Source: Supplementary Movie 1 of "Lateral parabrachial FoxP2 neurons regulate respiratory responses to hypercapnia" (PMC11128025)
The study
The authors record and manipulate neurons expressing the transcription factor FoxP2 in the parabrachial nucleus (brainstem) of male mice, to test their role in breathing and arousal during sleep, wake and CO2 exposure.

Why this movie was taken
To follow individual neurons in a freely behaving mouse. FoxP2-Cre mice received Cre-dependent GCaMP6s (brighter when intracellular calcium rises) and an implanted GRIN lens with a miniature microscope, imaged at 5 frames per second. It is a screen recording of analysis software. Top right: DF/F image (change in fluorescence over baseline, grey scale), with hand-drawn cell outlines and coloured arrows. Top left: DF/F traces of four neurons (C01 purple, C02 green, C03 pink, C06 red), matching the arrow colours. Bottom: locomotor activity, labelled Acc x on screen, though the supplement calls it EMG. Orange vertical lines are the playback cursors. Axis units are not printed; there is no scale bar. No CO2 stimulus is mentioned for this movie.

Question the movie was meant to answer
How does the calcium signal of individual neurons vary over time, and does it bear any relation to the animal's movement?

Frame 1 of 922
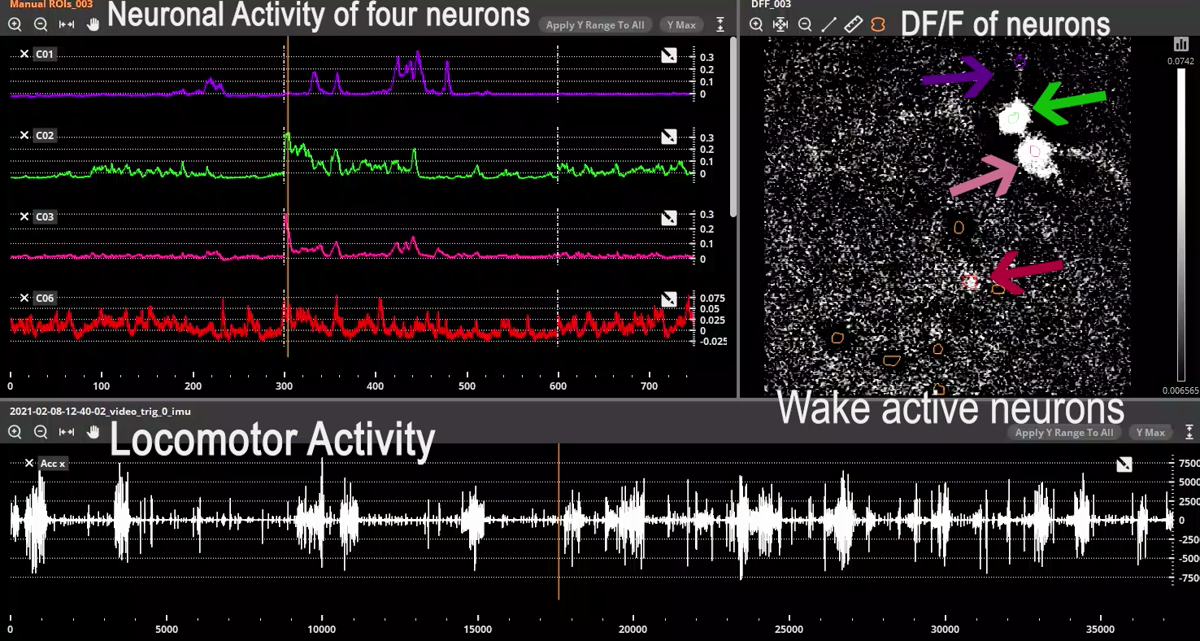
Lateral parabrachial FoxP2 neurons sit in the dorsolateral pons. Other work shows that most FoxP2 neurons in this nucleus are glutamatergic [PMC9119955], and a descending link to medullary breathing circuits has been proposed [PMC10117663], so they could tie respiratory drive to behavioural state. Here they express GCaMP6s: firing opens voltage-gated calcium channels, calcium binds the sensor and fluorescence rises, then fades over a second or more, so the signal reports smoothed activity rather than single spikes. The experiment asks whether neighbouring neurons share one activity pattern and whether it follows movement.

At this moment the population is unevenly active. C02 and C03 are both well above baseline, their somata saturating the DF/F display, while C01 next to them is silent and C06 shows only a small, weak signal. The faint band beside C03 may be a dendrite or neuropil. The C02 and C03 traces stand near 0.3 just after a dashed line, probably a join between recording segments, so the start of their rise may not have been captured. A light-onset artefact could contribute, and C02 also steps up slightly at the next dashed line, but C01's flat trace argues against a field-wide one.

The locomotor cursor lies in a quiet stretch, about three minutes before the next burst if its axis is in seconds. Strong calcium therefore need not accompany vigorous movement, if the two cursors are truly synchronised. The "wake active" label is the authors' classification.

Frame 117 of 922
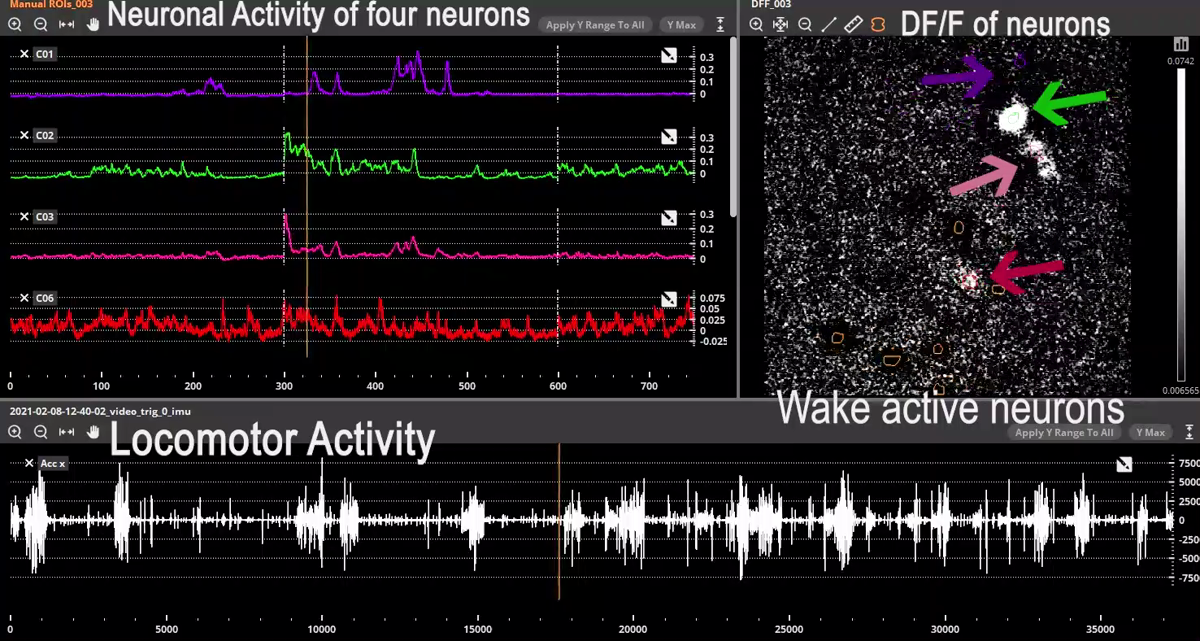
C03 has largely calmed down while its neighbour C02 keeps firing, so two neurons that began high together have separated. C03's trace drops from about 0.3 to near 0.05 within roughly seven seconds and then levels out, and its saturated soma shrinks early to a narrow streak. The curved process beside C03 fades with the soma in the first five seconds, so it is probably a C03 dendrite. The compact end of the streak persists and may belong to another cell. C02 declines more slowly, from about 0.33 to 0.17, with a re-rise to about 0.24. Its soma still looks saturated only because the display tops out near 0.07. With the same sensor in both cells, the slower fall probably reflects continued spiking in C02, though different calcium buffering or fading of an onset artefact could contribute.

C06 brightens and dims weakly without a trend, and C01 stays silent, so no shared drive governs all four in this stretch.

The locomotor axis spans about ten hours if it is in seconds, so its cursor should barely move in 23 seconds. It stays in a low-movement stretch, so C02's firing does not seem to need vigorous movement.

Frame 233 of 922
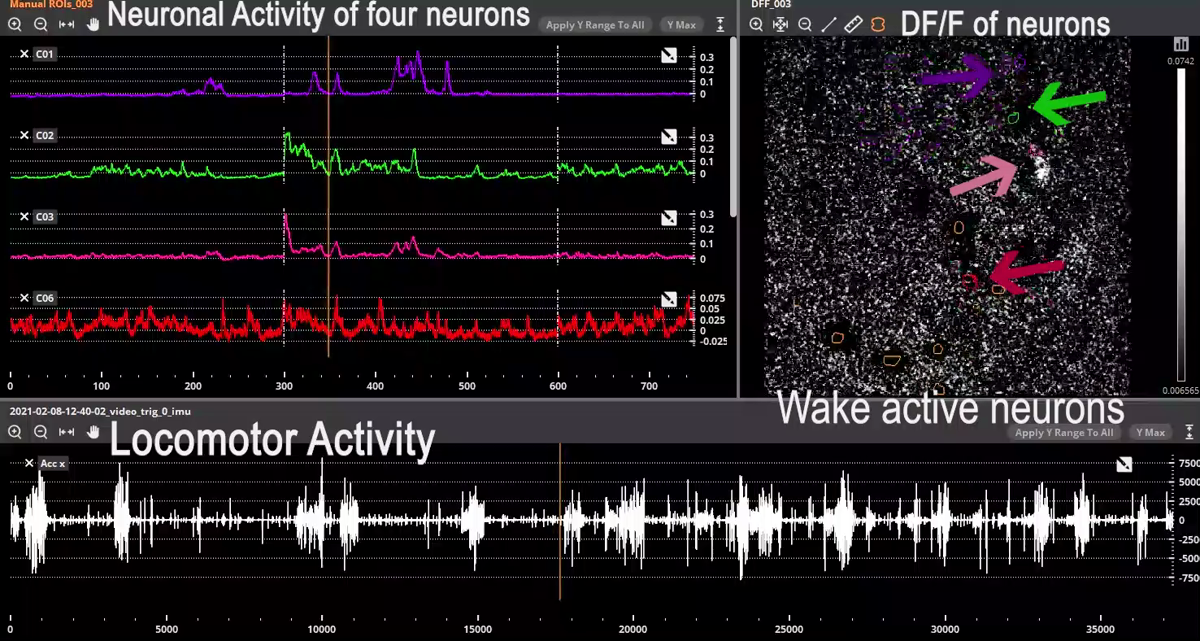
C01 breaks its silence with a discrete calcium transient, while its neighbours follow their own courses. Its soma saturates and its trace climbs steeply to about 0.2, then falls back more gradually, as expected if a burst of spikes loads GCaMP6s and calcium is then cleared. C01 was therefore healthy and labelled, so its earlier flat signal was probably real quiescence, which strengthens the case against a field-wide onset artefact.

C02 dims while C01 is bright, recovers as C01 fades, then falls to baseline. That recovery suggests renewed spiking rather than one fading transient, but a single exchange cannot show that one cell inhibits the other. C03 re-brightens modestly with C02's recovery before its soma goes quiet, and its curved side process glows again with it, supporting a C03 dendrite. The streak on C03's other side outlasts the soma, making a separate cell or a locally active process more likely. C06's weak signal subsides, while a diffuse band near it brightens, probably neuropil or out-of-focus cells.

The four neurons end this interval in a shared lull, reached at different times. The locomotor cursor creeps forward at about the pace of the calcium time base and stays in a low-movement stretch, so C01's burst did not need vigorous movement, though slight movement could still matter.

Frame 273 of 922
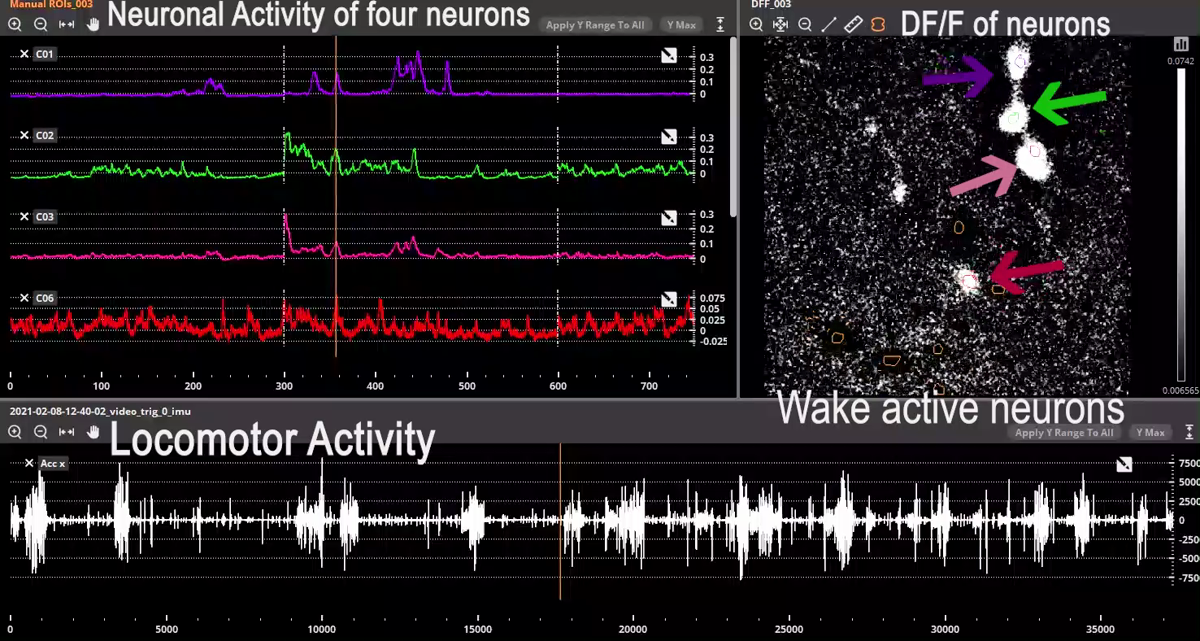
The population leaves its lull and the four neurons are recruited in sequence until all are active together. C02 ignites first, its soma saturating within two or three seconds. C03 fills out next as C01 starts to rise, and C06 follows with an unusually clear signal. An unoutlined thin process with a bright end also appears, probably a dendrite or another cell. The bright area at C03 spreads well beyond its outline late in the rise, so a second, overlapping cell may be firing there.

Staggered onsets, spread over about five seconds, suggest a common excitatory input reaching cells with different thresholds or input strengths, though local excitation is possible. Scattered light could blend the adjacent C01, C02 and C03, but cannot easily explain distant C06. Other outlined cells stay dark, which argues against a field-wide movement artefact. Unlike the earlier cell-by-cell activity, these cells now co-activate. C01 and C02 being bright together also weakens the idea of mutual inhibition.

The locomotor trace around the cursor is still low, so this shared episode does not coincide with vigorous movement if the cursors are synchronised.

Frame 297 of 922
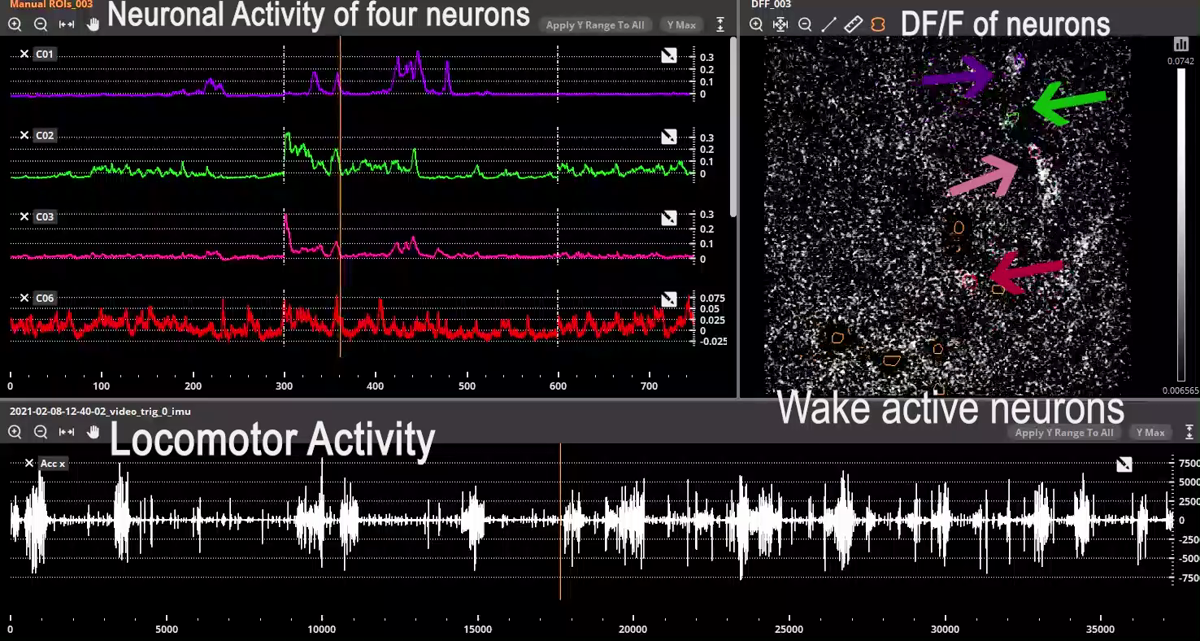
The co-activation ends and the four neurons drop back into a lull, so this was a brief shared episode rather than a lasting shift in state. C06 fades first, along with the unoutlined process. C03 follows, and C01 and C02 shrink last, reaching near-background after roughly five seconds.

This order runs broadly from weakest to strongest transient. The simplest reading is that firing fell in all four at about the same time, and the larger calcium loads took longer to be pumped out and to leave GCaMP6s, so their somata stayed visible longer. Sustained spiking in C01 and C02 could add to this.

Two sources beyond C03 behave differently. A compact spot close to C03 stays lit. Farther along, a larger source flares as C03 is dimming, goes dark within about two seconds, then begins to brighten again as the lull sets in. Its pulses do not follow C03, so it is probably another cell, though a locally active dendrite is possible. A third unoutlined spot farther from C03 flickers briefly.

The locomotor trace around the cursor remains low, so the end of the episode is not marked by a visible movement burst.

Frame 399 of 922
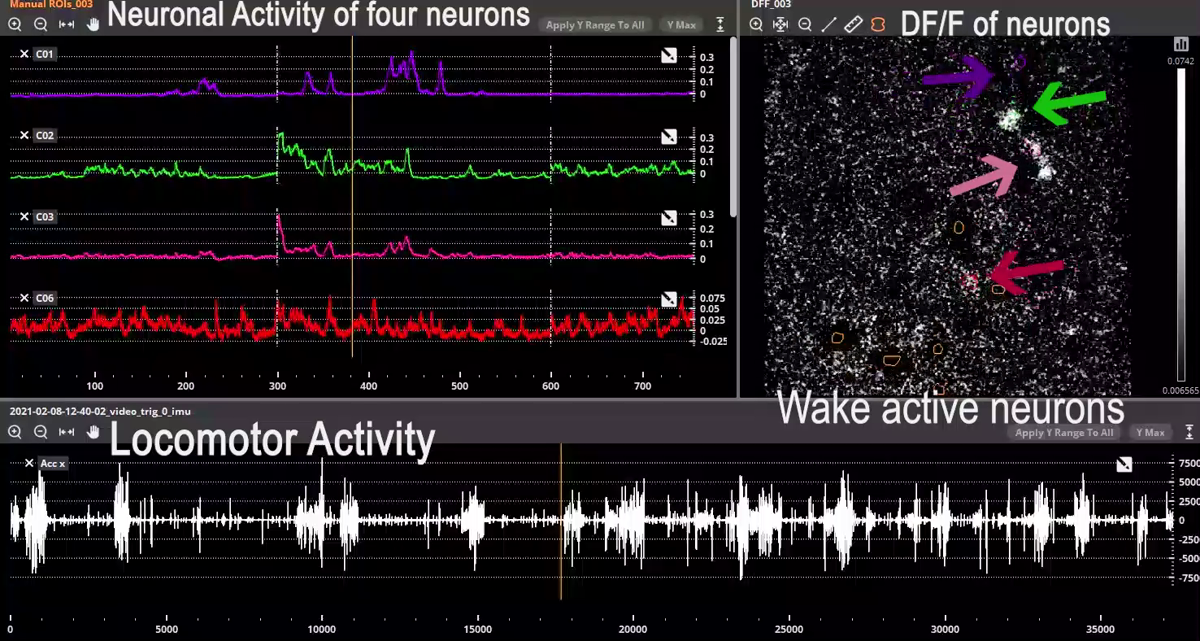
The population leaves the lull one cell at a time, so the shared episode gives way to independent activity. The larger source beyond C03 acts first and pulses twice: a flare of two or three seconds, then, about five seconds later, a compact, soma-sized, saturated body that fades over several seconds. C01 has only a weak afterglow during the first flare, and C02 flickers faintly and goes dark again just before the second. This makes a separate, unoutlined neuron the likeliest source, rather than a dendrite of C03. A smaller spot between it and C03 stays lit after the large body has gone, so it is probably a different structure.

C02 reactivates next: its soma brightens strongly, dims and brightens again within several seconds, while its trace stays near or below 0.1, about half its peak in the shared episode. Small, repeated spike clusters would explain this better than one slowly clearing calcium load. C03 recovers weakly at the end; C06 brightens too little to distinguish from its noise. C01 fires no new transient, so input reaching C02 now is probably selective, or too weak to recruit C01.

The locomotor trace stays low across these 20 seconds, so this activity arises without vigorous movement.

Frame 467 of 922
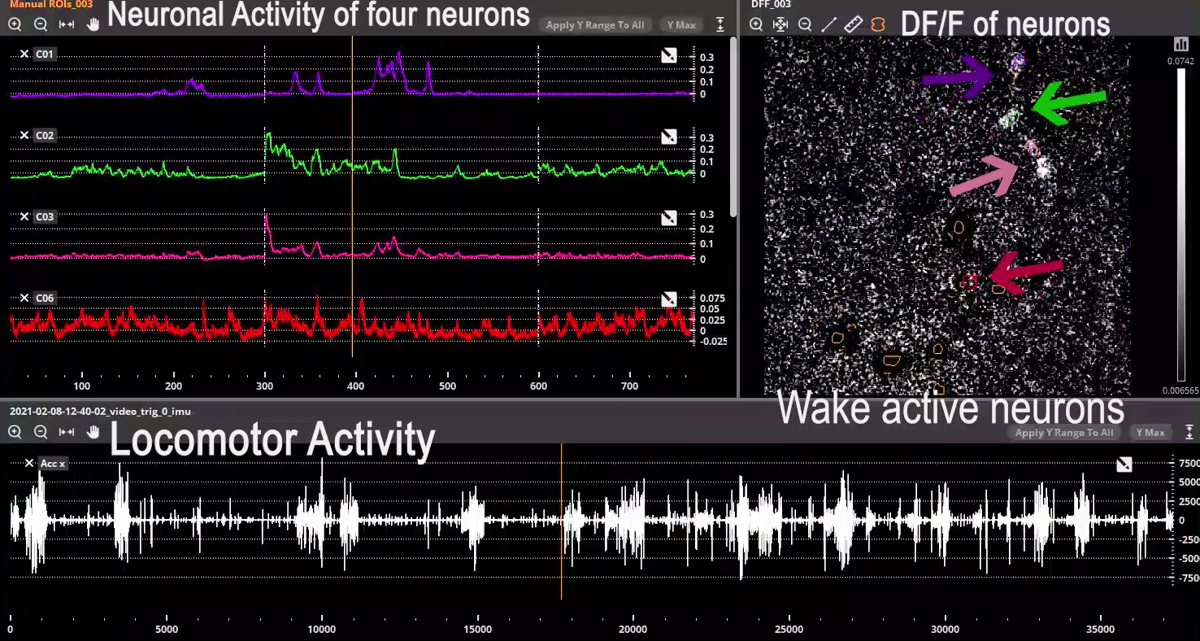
C02 fires alone in a sustained bout, while the other three marked neurons contribute little. Its soma fills out and stays bright for roughly ten seconds, with its trace hovering near 0.1 and then easing. GCaMP6s would normally fade sooner after one burst, so C02 was probably still spiking at a low, steady rate. It then dims within two or three seconds, a speed compatible with firing slowing and calcium being cleared.

As C02 dims, C01 begins to glow faintly, along with a thin process between the two somata that could be a C01 dendrite. C01's trace is still near baseline, so this is at most weak early activity. It resembles the earlier exchange between these cells, but their joint activation argues against simple mutual inhibition.

The compact spot beside C03 stays lit and brightens a little while C03 fades, supporting a separate cell or process. The larger source beyond it is silent. C06 only flickers. The locomotor trace at the cursor is low, so C02's bout does not depend on vigorous movement.

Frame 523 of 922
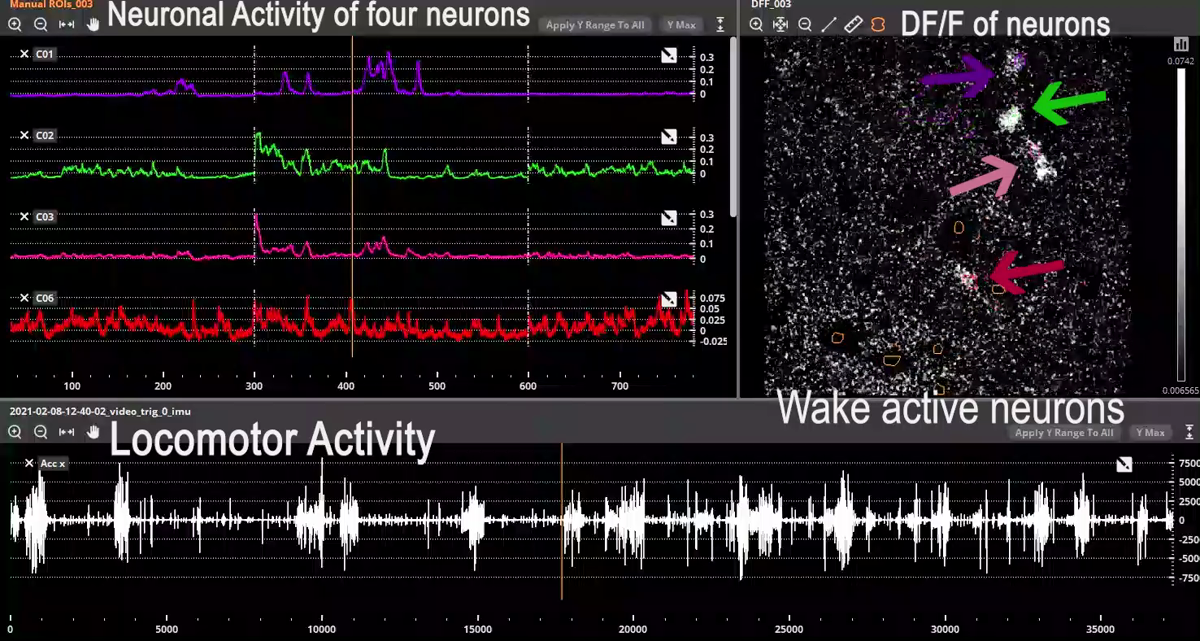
C06 fires a discrete transient of its own while C02 resumes a weaker bout. C02's soma refills within a couple of seconds but flickers at partial brightness, with its trace near 0.05, so the earlier dimming was a pause and the drive has weakened.

C06 stays dark until midway, then saturates in under two seconds, holds, and fades over the next few, as expected if a short spike cluster loads GCaMP6s and calcium is then cleared. Its trace reaches about 0.07, a peak like that in the shared episode, but C01 and C03 are not recruited with it. C06 therefore probably receives some separate input, and its late entry earlier need not mean a higher threshold to a common drive.

C01's faint glow wanes, then returns weakly at the end alongside a slight C03 signal, too small to call a transient. The compact spot beside C03 remains lit. The locomotor trace stays low, so C06's transient also arises outside any movement burst.

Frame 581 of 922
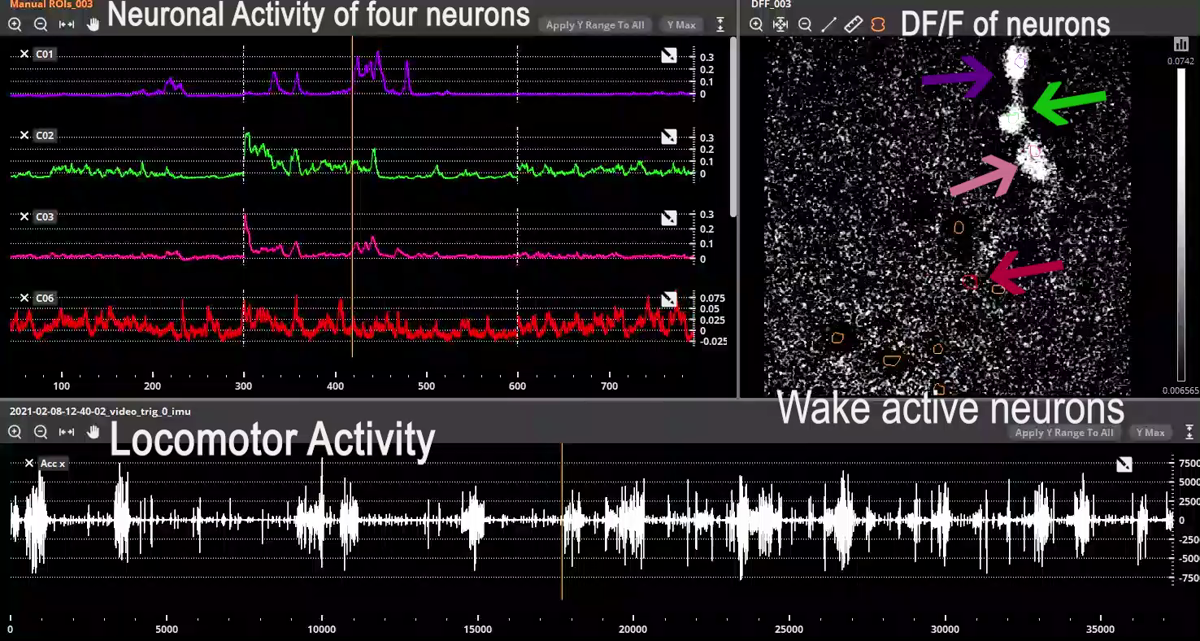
C02's bout ends, and within a few seconds the upper group of neurons is recruited together, a second shared episode, this time without C06. C02's soma dims to background in about three seconds, while C01 already glows. Then, within about a second of one another, C02 refills, C03 fills out together with an elongated body overlapping its lower edge, and C01 expands as its trace begins a steep climb. The larger source beyond C03 starts to light a second or two later. A narrow bridge links C01 to C02, perhaps a C01 dendrite or their overlapping scattered light.

C06's transient has faded and it stays dark apart from a weak flicker, so a common excitatory drive probably reaches C01–C03 without always engaging C06. Light spilling between these neighbours could exaggerate their synchrony, but C01 glowed while C02 was dark, so their signals are at least partly separate. A diffuse band below C03 may be active neuropil or out-of-focus cells.

The locomotor trace shows no burst here, so vigorous movement does not appear to trigger this episode.

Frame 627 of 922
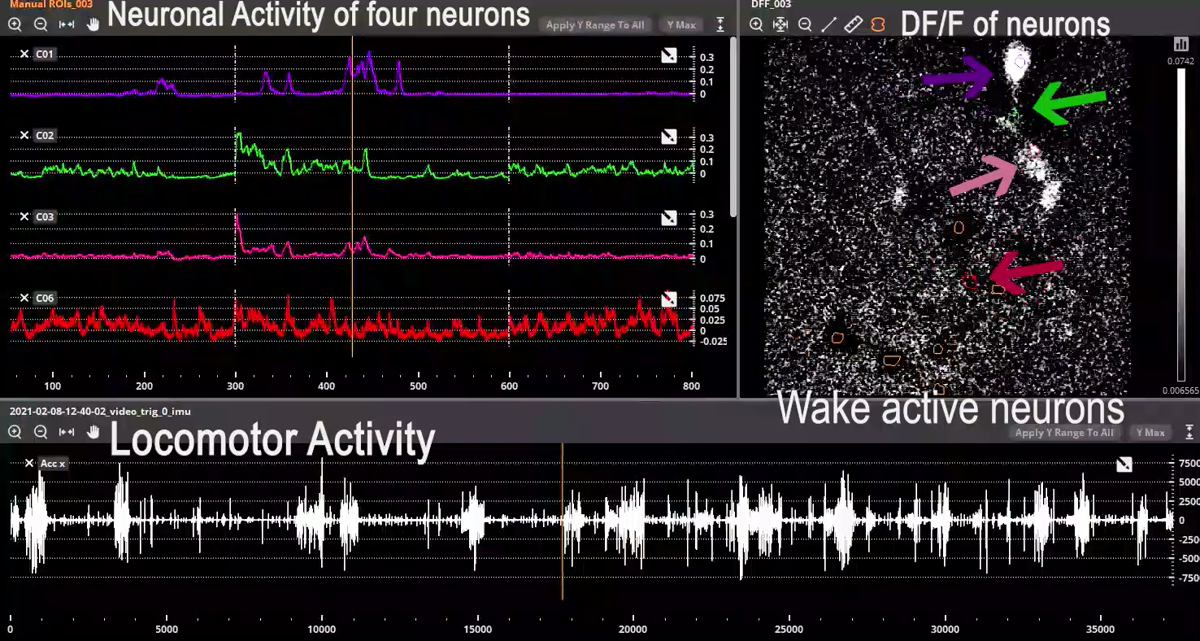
The second shared episode breaks apart: C01 keeps firing while C02 drops out and C03 weakens. C01's soma stays saturated for the whole nine seconds. Its trace peaks near 0.3 and settles above 0.15, longer than one GCaMP6s transient should last, so C01 is probably receiving sustained, uneven drive. C02 stays full for about the first half, then shrinks to a faint remnant, as expected if its spiking slowed and calcium was cleared. C01 outlasting C02 further separates their signals from shared scattered light.

C03 swells early, then dims. The larger source beyond it becomes distinct, fades with C03 and brightens again at the end, when C03 recovers only weakly, which again favours a separate neuron.

A thin process with a bright end, probably the one from the first shared episode, lights up, fades, and its end brightens again. It may share some of this input, whereas C06 stays dark. The locomotor trace remains low, so C01 sustains its firing without vigorous movement.

